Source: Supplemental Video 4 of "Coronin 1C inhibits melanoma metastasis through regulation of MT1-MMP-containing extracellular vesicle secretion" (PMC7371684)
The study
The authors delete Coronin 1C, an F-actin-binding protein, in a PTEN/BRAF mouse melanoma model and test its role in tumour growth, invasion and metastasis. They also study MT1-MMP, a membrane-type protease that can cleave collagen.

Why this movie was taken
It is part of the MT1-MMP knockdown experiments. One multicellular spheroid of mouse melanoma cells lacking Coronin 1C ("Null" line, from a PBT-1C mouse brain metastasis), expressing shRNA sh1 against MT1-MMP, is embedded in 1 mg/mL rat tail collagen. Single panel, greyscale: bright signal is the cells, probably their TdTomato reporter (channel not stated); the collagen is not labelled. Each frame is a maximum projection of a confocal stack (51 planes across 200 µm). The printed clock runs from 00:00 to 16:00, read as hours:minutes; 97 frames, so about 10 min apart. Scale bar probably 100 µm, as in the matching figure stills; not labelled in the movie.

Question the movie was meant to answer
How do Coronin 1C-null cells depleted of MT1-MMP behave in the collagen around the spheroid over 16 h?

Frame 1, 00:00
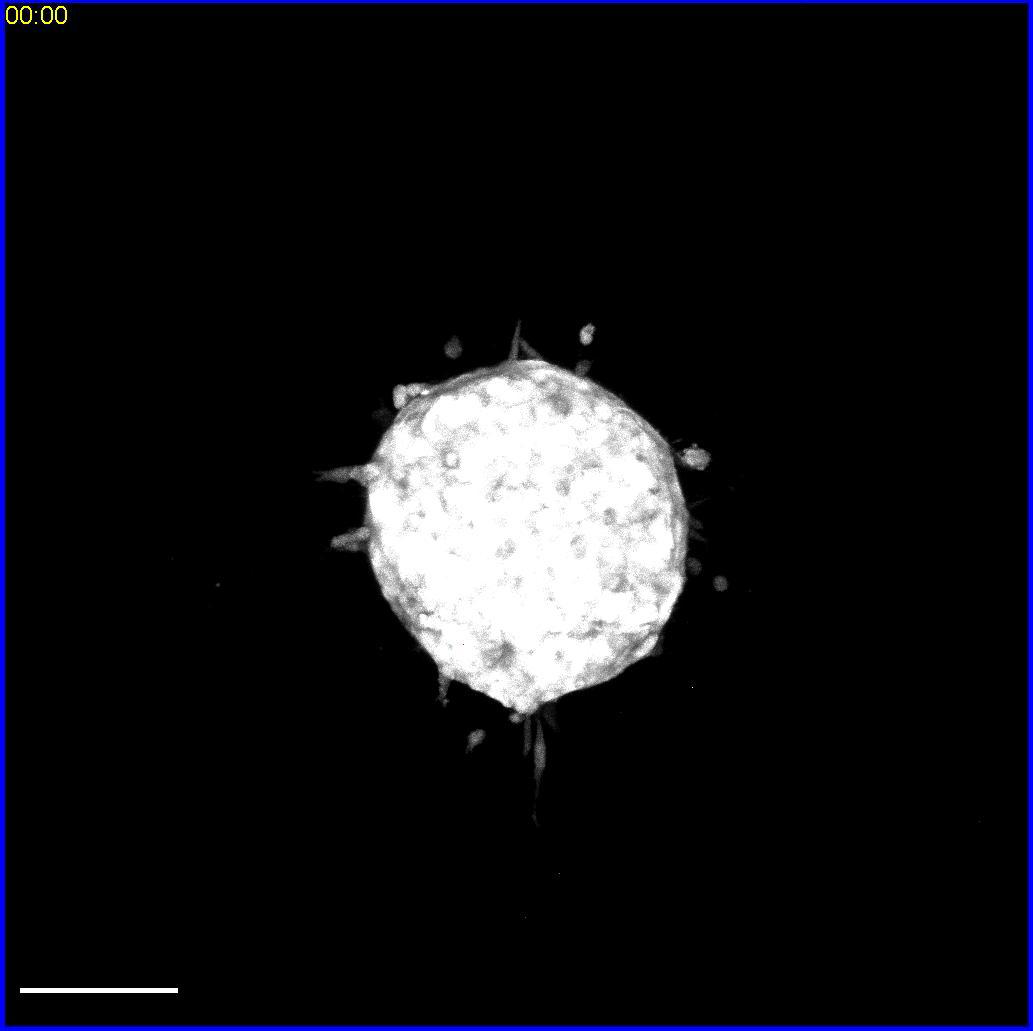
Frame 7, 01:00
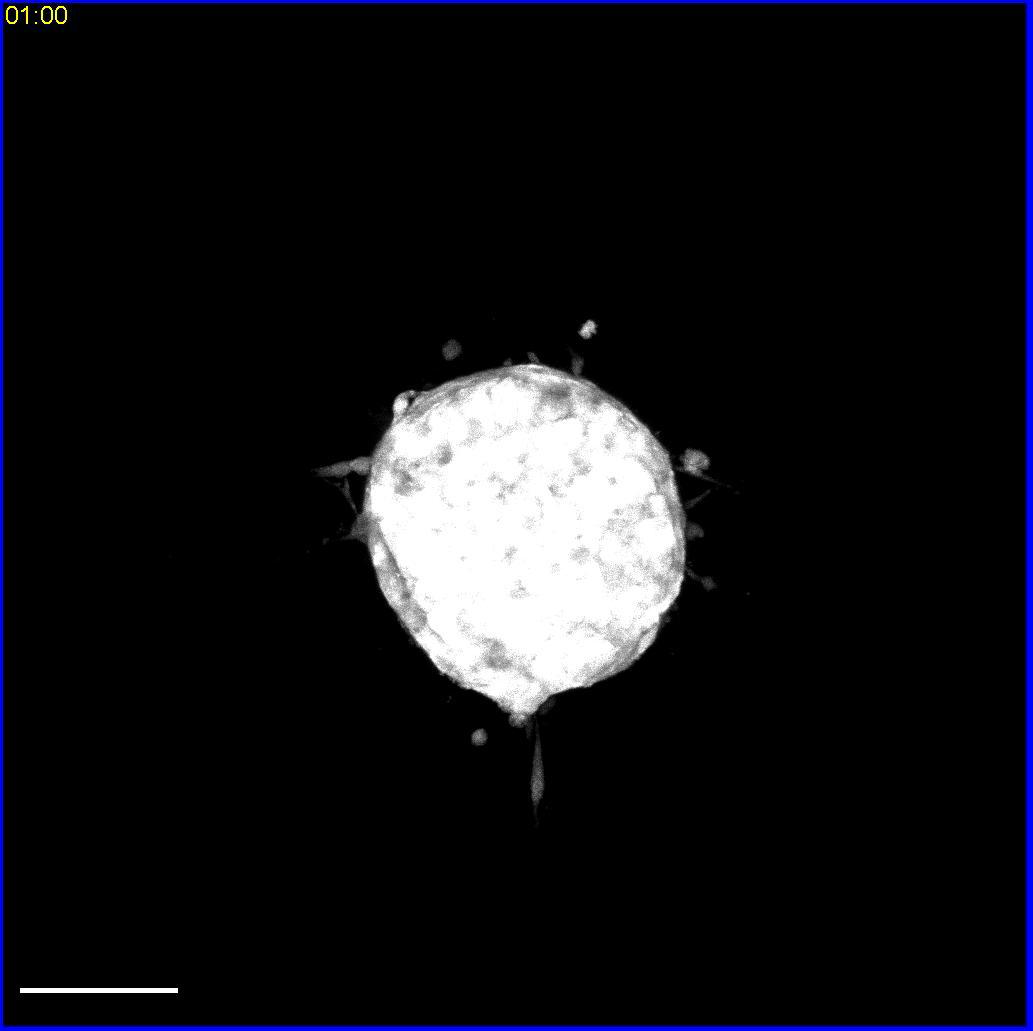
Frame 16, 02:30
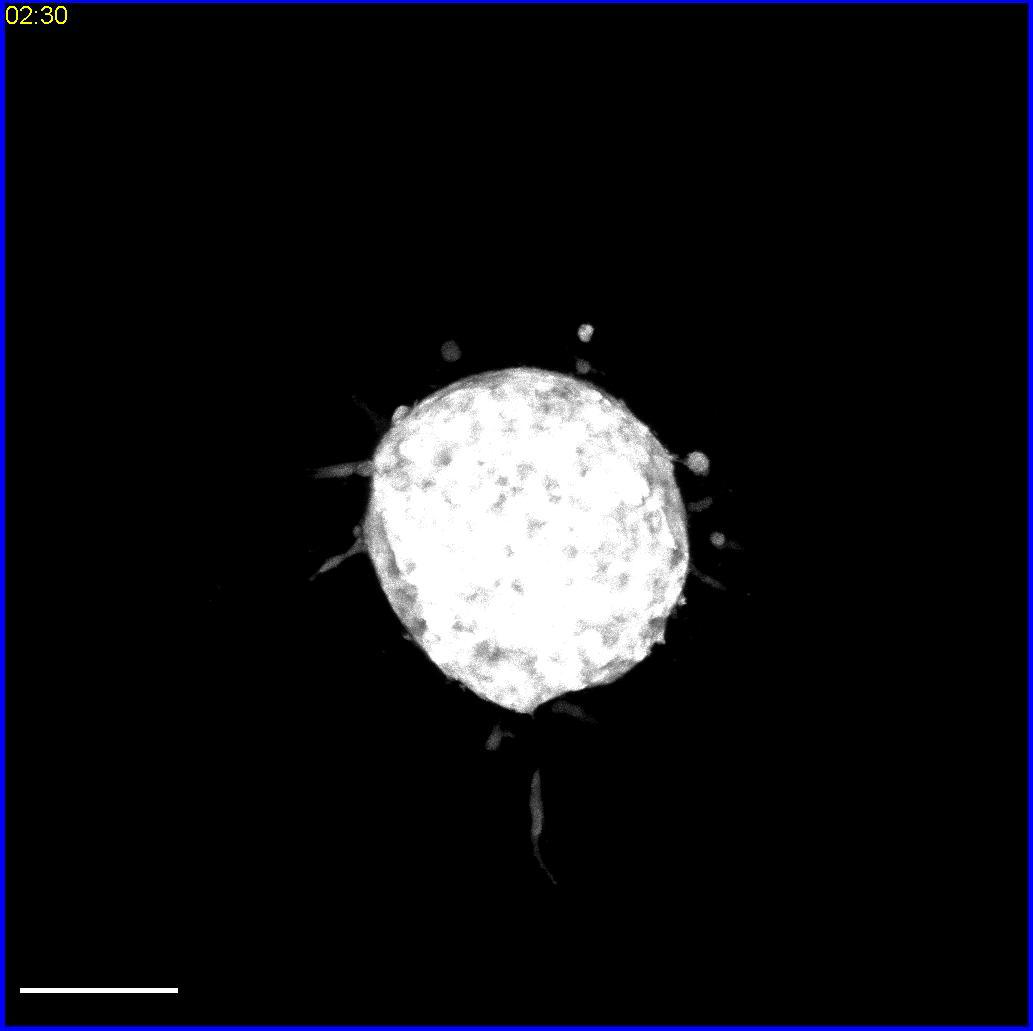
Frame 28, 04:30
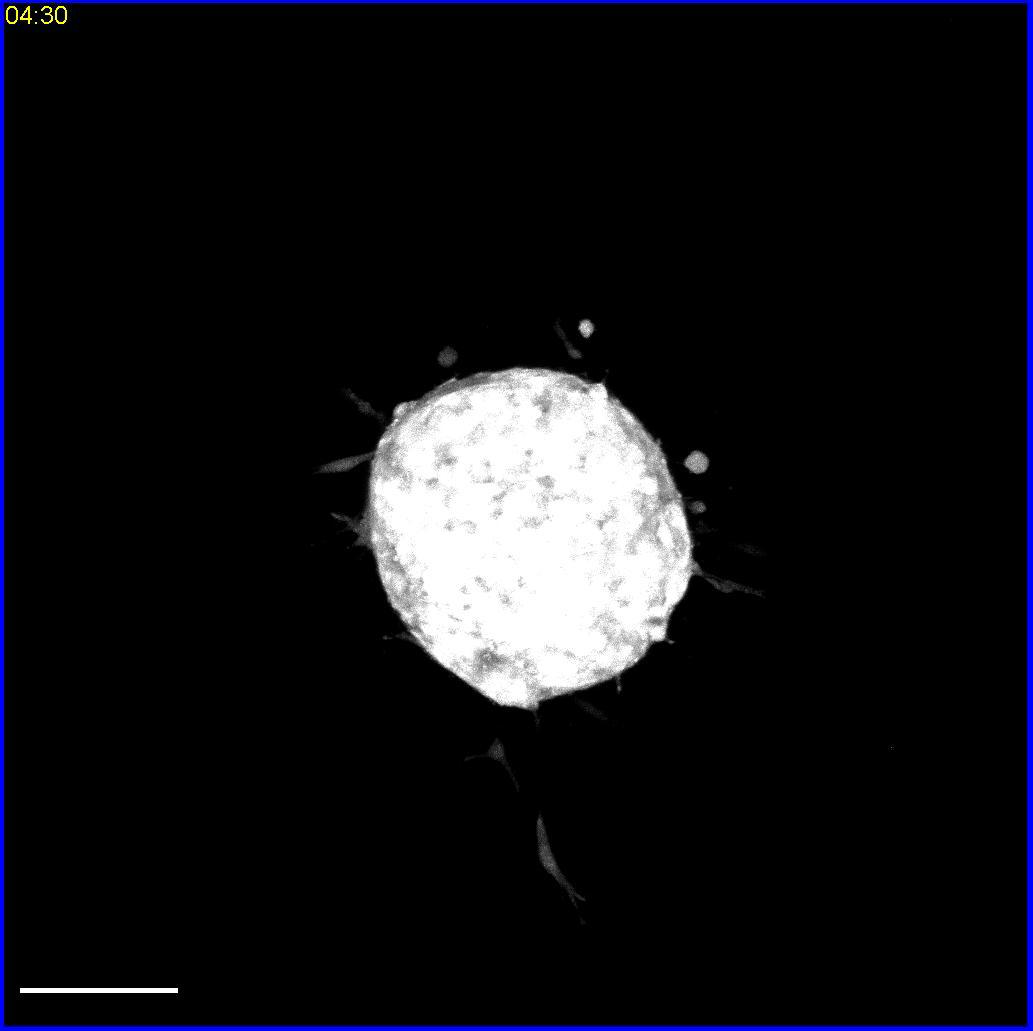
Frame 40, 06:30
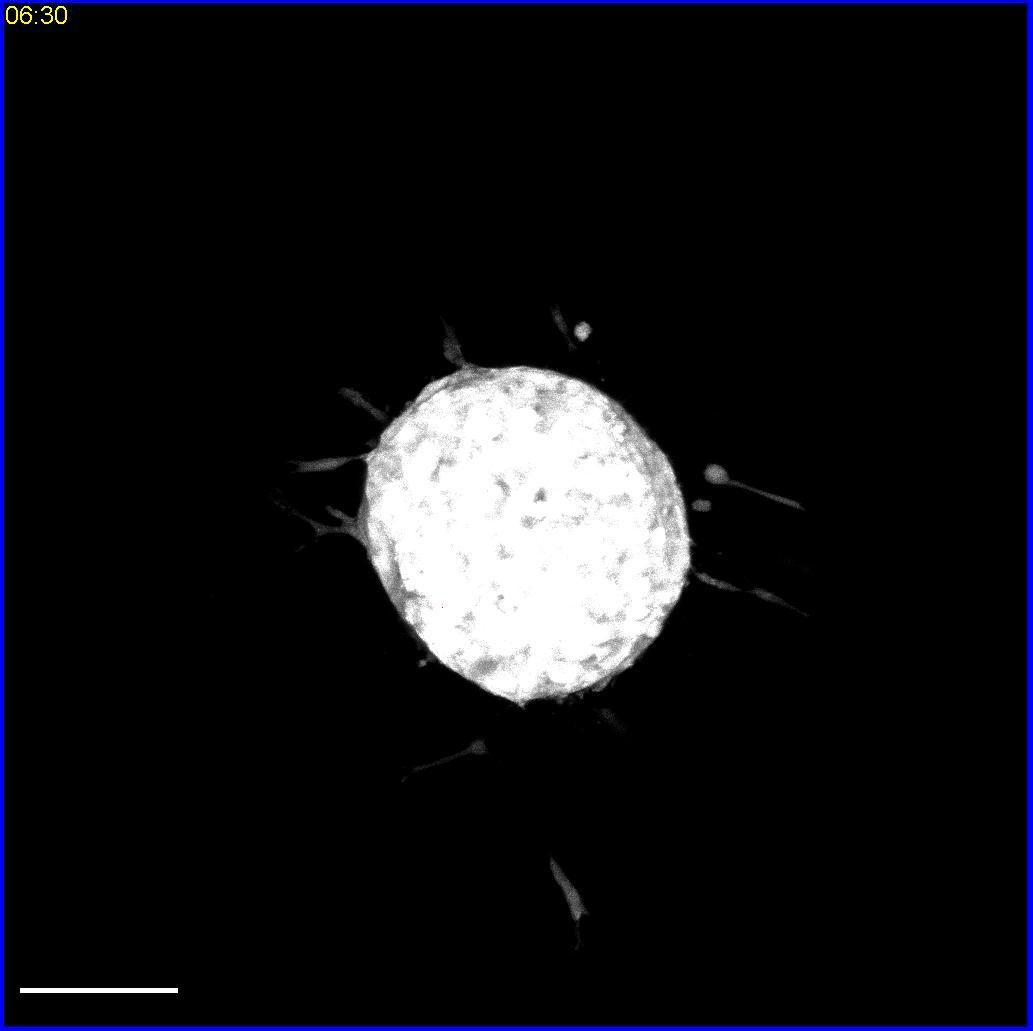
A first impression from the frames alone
Constant mean diameter hides a change of shape: the spheroid widens toward its flanks and shortens between its poles. The notes repeat that the diameter holds, but the outline is not static. On the contact sheets (bar taken as 100 µm) the pole-to-pole length falls from about 225 to 210 µm, while the flank-to-flank width grows from about 205 to 225 µm by 13:10. It still looks wide at 16:00. The longest attached strands leave from the flanks and the lower-right side. Strands may therefore be pulling a cohesive, fluid-like tissue toward them (inference). Some shortening is loss of the cone at the leader's exit. Cells crowding at flank exits or slow rotation could also contribute.

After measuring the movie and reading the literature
Tumour cell ball slowly becomes a slanted oval
In one movie, a ball of melanoma cells in collagen kept its projected size over 16 hours but became a diagonal oval; bulges where chains of cells leave account for part of this, and the cause of the rest is unknown.

What is missing comes first. Whether strands pull the spheroid needs its depth axes, the matrix displacement and strand cutting; none is available in these projections, and the one proxy for interior flow gave answers that depended on the frame interval. The cause is therefore untested.

What is seen, in one spheroid, is a real change of outline. With strands removed, height falls from about 223 to 207 µm and width rises from about 205 to 224 µm by clock 13:20, while projected area stays steady. The first reader's numbers hold, but "poles versus flanks" is incomplete: those two extents are nearly balanced again by 16:00. The lasting change is a diagonal oval, upper left to lower right, with aspect ratio 1.09 to 1.30, or 1.25 after the heaviest opening. Drift, segmentation and in-plane rotation do not explain it. Roll or flattening in depth cannot be excluded.

Chains of cells leave from broad corners. Of 12 sectors with strong late strands, 8 moved outward, against 3 of 12 others, suggestive but not significant. Leaving out strand sectors by a neutral rule lowers the elongation gained by 13 h from a typical 0.11 to 0.06; that is more than any rotated version of the same mask does, yet most of the change remains. I had first chosen the sectors by eye and found almost nothing left; that was too strong a claim.

Several results go against any simple strand explanation. The 337° sector, with strong attached strands, moves inward by 18 px; bulges precede strands in 3 of 8 sectors that have both. Whole-movie sector correlation is weak, and earlier strand signal does not predict bulging. In the final third the elongation and strand axes differ by 28°.

Other movies give no rule. Two of four end less round, two rounder. Elongation follows strands in 2 of 5 movies, one of which is rounding up. The split between Coronin 1C-null and expressing spheroids is 3 against 2, one each, confounded by starting shape.

The paper measures cell speed and, in the text searched, does not discuss core shape. Its Fig. 7e shows the cornered outline and labels this spheroid sh2, whereas the video title says sh1. A published model already links fluid-like embedded spheroids with shape change. I rate this a modest, real, mostly ordinary shape change.

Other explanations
1. Strand traction on a cohesive, fluid-like body (reader's idea): 0.3 as main cause. For: straight edges between exits; minor axis -8% at stable projected area; residual elongation outside strand sectors; growth axis 38° vs attached-strand axis 20° (cos 2Δ 0.80), 16° vs 8° in the middle third; sector rho 0.49, p 0.04 for frames 1-81, one of several intervals and the smallest p possible. Against: the 337° sector moves inward; strand signal before each interval does not predict change (rho -0.16 to 0.19, p at least 0.12); final-third axes differ (54° vs 26°); sh2 does not align overall.
2. Spontaneous shape drift or change of depth (z): 0.15. Projection cannot test it; Rescue and OE also change shape, towards round.
3. Out-of-plane roll: 0.1. Texture drifts 12-13 px upward, about 5° if rigid (inference); too small unless strongly elongated in z, but surface-cell exchange can hide more.
4. In-plane rotation: under 0.05; cannot change AR. Net 0.016 ± 0.023 rad (lag 1), -0.008 ± 0.018 (lag 2); synthetic 1° turn and 1% shear recovered.
5. Segmentation, saturation or stage drift: under 0.05.
6. Loss of starting cones: part of early height loss only.
Texture diagonal stretch: 0.087 ± 0.038 (lag 1), 0.067 ± 0.027 (lag 2), about 0.17 expected from the outline; frames 1-80 at lag 4 gave 0.030 ± 0.032, and the full-movie lag-4 run failed. Texture also showed spreading of 0.179 ± 0.034 at lag 1 while projected area stayed steady, so it is not a clean measure of the body.

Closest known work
Nearest opened: PMC12242829 (passages), a vertex model of a spheroid in a fibre network: fluid-like spheroids change shape over time while remodelling the network, solid-like ones do not. Same: embedded body changing shape beside a matrix it pulls. Differs: mainly simulation, pre-invasion. Left as new: only the measured axes and strand-exit corners of one invading melanoma spheroid.
PMC13639091 (passages): vimentin, fluidity, collagen contraction; projected area and nuclear aspect ratio, no core axes in the passages returned.
PMC8564056 (passages): solid- and fluid-like phases with asymmetric invasive branches; cell shapes, not core axes.
PMC4791242 (passages): invasion by anisotropic contractile stress; radius measures.
PMC6155084 (passages): melanoma traction and collagen alignment, single cells and ridges.
PMC7192581 (abstract only): spheroid traction using spherical symmetry.
PMC8887745 (abstract only): aligned collagen biases invasion.
In the passages read I found no measurement of melanoma spheroid-core axes during invasion; whole papers were not read.

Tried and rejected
Claim that almost all elongation before 13 h is strand-exit bulging: rejected, because the hand-chosen mask (rank 1 of 24 against its rotations) was post hoc and neutral masks leave about two thirds. In-plane rotation. Segmentation dependence. Cone loss as sole cause. Earlier strand signal as predictor of bulging (none; a check, 5 of 8 follow, 3 precede). Strand alignment as a rule across movies (2 of 5). Texture flow as proof of tissue stretch (inconclusive).

